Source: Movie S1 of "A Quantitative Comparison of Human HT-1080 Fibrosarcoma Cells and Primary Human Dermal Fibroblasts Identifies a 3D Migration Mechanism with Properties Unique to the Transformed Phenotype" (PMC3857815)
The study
The authors compare migration, shape and adhesion of human HT-1080 fibrosarcoma cells and primary human dermal fibroblasts, using defined 2D surfaces and 3D hydrogels. The 3D gel ("synthetic ECM") is poly(ethylene glycol) crosslinked with a peptide that matrix metalloproteinases (MMPs) can cut, and carries RGD peptide for adhesion. Its mesh size is tens of nanometres.

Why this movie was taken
It is an inhibitor test on HT-1080 cells embedded in this gel (220 Pa shear modulus, 1000 µM CRGDS). Left panel: control, DMSO. Right panel: GM6001, an MMP inhibitor (10 µM). Gels swelled overnight before the medium was exchanged; imaging began 2 h after the exchange. The images are greyscale with no fluorescent marker mentioned; each frame is a minimum intensity projection of a z-stack (10 µm slices, middle 500 µm of a gel about 1000 µm thick), so cells at different depths appear together. One frame every 15 min, 24 frames, printed clock 00:00 to 05:45 (h:min). Scale bar 100 µm.

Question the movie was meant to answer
Does inhibiting MMPs affect how HT-1080 cells behave and move in this gel, compared with the DMSO control?

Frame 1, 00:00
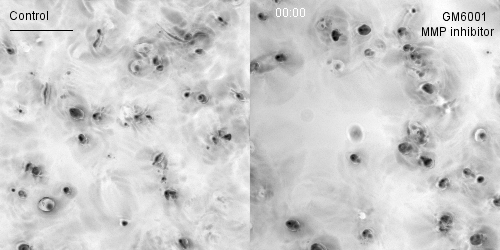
HT-1080 fibrosarcoma cells sit enclosed in a synthetic matrix whose mesh, tens of nanometres wide, is far too fine for a cell body or nucleus to squeeze through. Integrins can grip the RGD peptides, and actomyosin can push and pull, but to advance a cell should normally have to cut the peptide crosslinks with MMPs, secreted or membrane-bound, and open a path its own size. GM6001 chelates the zinc in the MMP active site, so the experiment asks whether protrusion, shape and movement depend on that cutting while adhesion ligand and initial gel are kept the same.

Most cells in both conditions are compact and rounded, roughly 10–20 µm across, as expected for cells confined on all sides. Several control cells have irregular edges with short, spiky extensions, and a few profiles are slender; the inhibited cells look mostly smoother, though some are uneven. One control body lies inside a larger clear-rimmed space, perhaps a cavity in the gel or a swollen or dying cell.

This is not an untreated baseline: the cells had overnight to remodel the gel, then 2 h in drug or DMSO. Apparent clusters may be cells at different depths, and a single frame cannot show motility.

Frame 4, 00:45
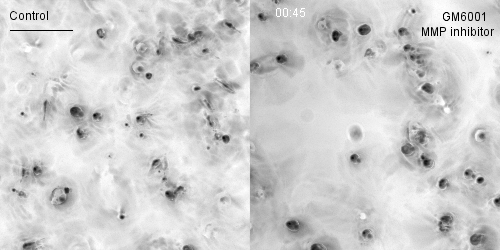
Control HT-1080 cells are moving through the gel, while the GM6001-treated cells stay almost in place. Over 45 min several control cells shift by roughly 20–30 µm, about a cell diameter or two, in different directions while neighbours stay put, which argues against gel drift. Shape changes accompany this: one cell lengthens as it moves, then looks compact again; another near the panel border stretches into a spindle; a tight group on that side spreads apart. This fits cells cutting crosslinks and pulling forward on RGD, though some may be reusing paths opened overnight.

Inhibited cells change outline slightly, and one in a cluster becomes rounder, so some still have active cortices. Their lack of displacement probably reflects uncut matrix, although 45 min is short and toxicity is not excluded.

The clear-rimmed control body travels about 20 µm and deforms with its rim, carrying a dark body inside it, so it is probably a living, migrating cell rather than a fixed cavity. The rim may be a vacuole or only an effect of its depth in the gel. It closes on a small dark cell that keeps its place.

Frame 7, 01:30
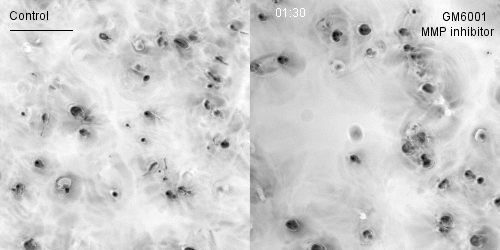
Control HT-1080 cells are migrating in steps, extending into the gel and then bringing the body up. One slender cell pushes a thin process ahead and its body follows along the same line, about 20 µm in 45 min. A lower cell travels about 35 µm: it advances, pauses while stretching into a spindle, then advances again and rounds up. A third draws in a fan of spikes as its body moves toward them, then sends out new ones. The process probably grips RGD and softens a path locally by MMP cutting, after which actomyosin contraction moves the bulky nucleus forward.

Inhibited cells remain anchored, yet members of the central cluster keep changing lobes and outline. That favours active cortices confined by uncut gel over general death, without excluding partial toxicity.

The rimmed control cell keeps advancing and now overlaps the small dark cell, which has not moved and hides the rimmed cell's own dark body. The two were clearly apart at the start, so they are separate cells meeting in projection, perhaps at different depths.

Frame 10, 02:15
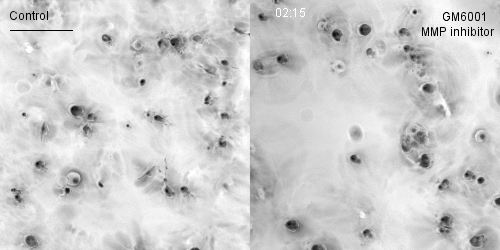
Control HT-1080 cells keep migrating by the extend-and-follow cycle. The slender cell on the left brings its body nearly 20 µm along the process it had already extended. A lower cell spreads a broad fan of spikes on one side, then slides into that side, covering more than half of its roughly 25 µm in the last 15 min. This slow extension and fast release would fit traction building on RGD until the path is wide enough for the nucleus.

Near the centre, one cell advances about 15–20 µm. A much smaller cell travels about 40 µm, over 20 µm of it in the last 15 min, and ends just behind it. The small cell is reversing: in the first half hour it had moved away from beside this neighbour, and it now comes back close to its own line, nearly at right angles to the neighbour's path. A track it opened itself is therefore a better guess than one opened by the neighbour. Another cell, round until now, sprouts lobes without travelling.

Inhibited cells still hold position; the central cluster rearranges its lobes beneath a smoother common outline, consistent with active but trapped cells. The rimmed control cell has slid past the small stationary dark cell, with its own dark body visible again inside the rim.

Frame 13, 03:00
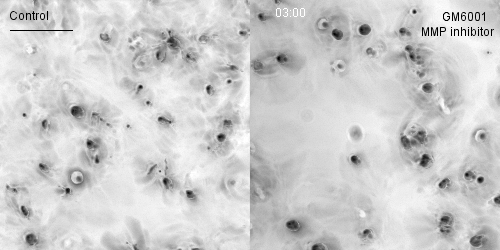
Control HT-1080 cells are still migrating, but not all in the same rhythm. One small cell travels about 40 µm, roughly 10–15 µm per 15 min without an obvious stall, alternating between compact and elongated shapes. Such steady progress would fit local cutting keeping pace with contraction, or a path already loosened; the movie cannot tell which. A neighbour leaving the left-hand trio moves the opposite way, about 20–25 µm, and the two end close together, while the largest cell of the trio stays put and the third stretches into a slender, branched profile. The central cell still moves in steps: it holds a forward process for 30 min, then its body flows into it. The small reversing cell beside it carries on in its own line for another 20 µm, elongating on the way, then stops by 02:45.

After about 5 h in GM6001, inhibited cells still do not travel, so their arrest is sustained rather than a brief pause. The largest lobe of the central cluster shifts about 10 µm, but only within the cluster's fixed outline, so the cells can still generate force where there is already space.

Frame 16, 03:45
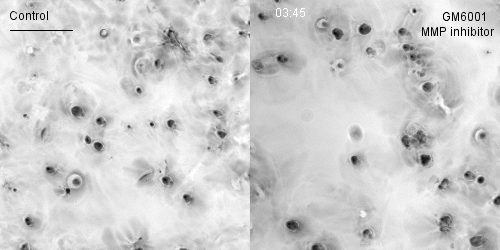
Control HT-1080 cells keep finishing their steps by retracting into compact bodies. The central cell draws its body about 10–15 µm into its forward process and rounds up by 03:30. Its small neighbour reverses again: it thins, travels roughly 35 µm back close to the line it came up, mostly in the first 30 min, then stops and rounds. Such shuttling would fit reuse of a path it has already cut. The branched member of the left-hand trio collapses into a round body within 15 min without travelling far, so contraction does not always yield a step. Actomyosin probably pulls the cell together after anchors at one end release, and the cell advances only if the front holds.

Two cells below it pass each other, perhaps at different depths. Near the panel border, by contrast, three cells move broadly the same way; one stretches into a long spindle and gathers at its leading end, about 25 µm on, while a neighbour stays put. Shared tracks or coincidence could explain that, so the movie does not settle whether cells guide one another.

Inhibited cells again only reshape lobes in place, so active cortices still produce no visible migration.

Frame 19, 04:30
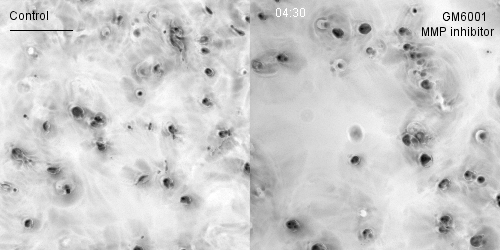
Control HT-1080 cells show both ways of advancing: leading with a branched front, or travelling compactly. At the left edge a cell arrives with a fan of fine processes ahead of it, and its body follows more than 20 µm in the last 30 min. The fan persists as the body moves, so new protrusion probably keeps pace with MMP cutting and contraction. The smallest of the nearby group moves about 25 µm, fastest between 04:00 and 04:15, and ends against or over a stationary neighbour; projection cannot establish contact.

Toward the panel border, the same three cells shift another 15–25 µm, again in roughly the same direction, two of them rounding from spindles. Adjacent cells barely move, so this is not gel drift; shared tracks or coincidence remain possible.

The rimmed cell has turned round. It goes back across the stationary dark cell within about 5 µm of the line it came by, which would fit reuse of a path it had already cut.

About 6.5 h into GM6001, inhibited cells still reshape lobes, especially in the central cluster, without migrating.

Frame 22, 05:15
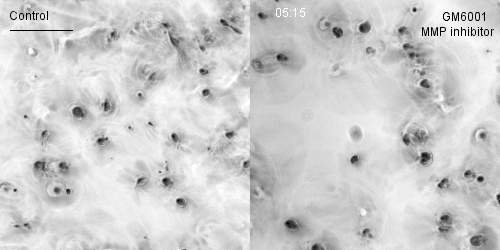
Control HT-1080 cells keep both modes of advance going. The fan-led cell at the left edge carries its body about 40 µm, roughly 10–17 µm per 15 min without stalling, and keeps its fine processes ahead throughout. Protrusion, gripping and cutting are probably renewed continuously at its front. The neighbour ahead works in steps: it stretches into a thin spindle by 05:00, then rounds up nearly 20 µm from where it began. In the left-hand trio, one cell draws away from the largest, first linked to it by a curved band, then elongating and contracting about 25 µm off. The small cell that had reached it is no longer resolved, so two cells may be moving together. The band may be a stretched process or an opened track; the projection cannot say which. A lower cell thins and sends out a process with little travel so far.

The rimmed cell moves clear of the small stationary dark cell and now leaves its earlier path by more than 10 µm, so it is not simply running back along its own track.

More than 7 h into GM6001, inhibited cells remain in place while the central cluster and the cell below it reshape. Between 05:00 and 05:15 one small rimmed cell abruptly loses its rim and dark core, perhaps by spreading, leaving the focal slices or dying, so local toxicity stays open.

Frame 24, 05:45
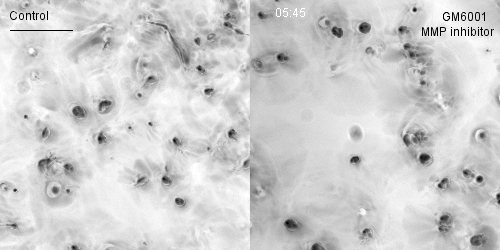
Control HT-1080 cells are still migrating, with quick steps alongside failed ones. The lower cell that had sent out a process gathers its body into it, about 17 µm in 15 min, completing another extend-and-follow step. A cell near the upper edge slides about 15 µm and thins into a branched profile, while one near the panel border shifts about 15 µm and then stops. The fan-led cell slows to about 10 µm in 30 min, its body still bristling with fine spikes, and the trio's travelling member splits into two dark lobes, then looks crescent-shaped, almost in place. Protrusion and contraction therefore do not always yield travel; probably the front must also grip and the path be wide enough.

Nearly 8 h into GM6001, inhibited cells still reshape without migrating. One cell in the upper chain abruptly loses most of its dark body between 05:30 and 05:45, perhaps by flattening, leaving the focal slices or dying. The small stationary control cell also shrinks and fades, so such losses need not mean drug toxicity.

Overall, the movie supports metalloprotease activity being needed for migration in this gel but not for shape change. GM6001 is broad-spectrum and also inhibits meprin α, yet it was essentially harmless to HT-1080 cells over 24 h in serum-free culture (PMC6275283), which makes general toxicity less likely here without excluding it.

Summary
HT-1080 cells are enclosed in a gel whose mesh is far smaller than the cell body, so travel should require MMPs to cut crosslinks while the cells pull on RGD and actomyosin brings the nucleus forward. In the control, cells move from the first 45 min. Many work in steps, extending a spindle or fan of processes and then gathering the body into it, typically 15–35 µm at a time, right up to the last half hour. Others advance more steadily, including a compact cell around 03:00 and a fan-led cell that covers about 40 µm between 04:30 and 05:15 before slowing. Two cells reverse direction. Extension sometimes fails to produce travel, and the largest cell of the left-hand trio stays put for the whole movie. In GM6001, from 2 to nearly 8 h of treatment, cells hold position while several, especially in the central cluster, keep changing lobes and outline. The inhibitor panel therefore separates cortical activity, which persists, from migration, which is not visible.

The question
Yes: with GM6001, visible migration is almost abolished, whereas many control cells travel one or more cell diameters. Comparing 00:00, 03:00 and 05:45 shows this clearly: inhibited cells keep nearly the same map, and control cells rearrange. Of 17 inhibited cells followed, 16 ended within about 8 µm of their start. Inhibited cells are generally rounder, with few long processes, yet their lobes change throughout, so they are not simply inert. In fibrillar collagen, HT-1080 cells can keep migrating in GM6001 by deforming through pores (PMC6627020); this gel has no such pores, which probably explains the stronger arrest. The answer is clear for behaviour, but only partial for mechanism. There is one field per condition and no pre-drug baseline, and GM6001 also hits metalloproteases other than MMPs. It was essentially harmless to HT-1080 cells over 24 h elsewhere (PMC6275283), but toxicity was not tested here. Gel cutting was not imaged, and the projection hides depth movement.

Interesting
1. Two control cells go back on themselves. The rimmed cell moves about 65 µm by 03:00, then about 40 µm partly back by 05:45, at first within about 5 µm of its outbound line, then leaving it. A small central cell shuttles down, up and down again over about 60 µm close to one line. The reversals are fairly certain; reuse of a self-cut track is a guess. Fluorescent gel with 3D tracking would show whether the return path is already degraded, and adding GM6001 mid-run would test whether existing tracks still allow movement.

2. The inhibited central cluster keeps rearranging rounded lobes within a nearly fixed outline. The largest lobe persists for the whole movie and shifts about 10 µm, so several cells sharing one cavity seems likelier than short-lived blebs. Membrane and nuclear labels would distinguish them, and blebbistatin would test whether contractility drives the rearrangement.

3. Two inhibited cells abruptly lose their dark bodies, a small rimmed one between 05:00 and 05:15 and one in the upper chain between 05:30 and 05:45. Death, spreading or leaving the imaged depth are all possible, with low confidence in any. A stationary control cell also fades near the end, so the drug need not be the cause. A viability dye and an inactive GM6001 analogue would test toxicity.

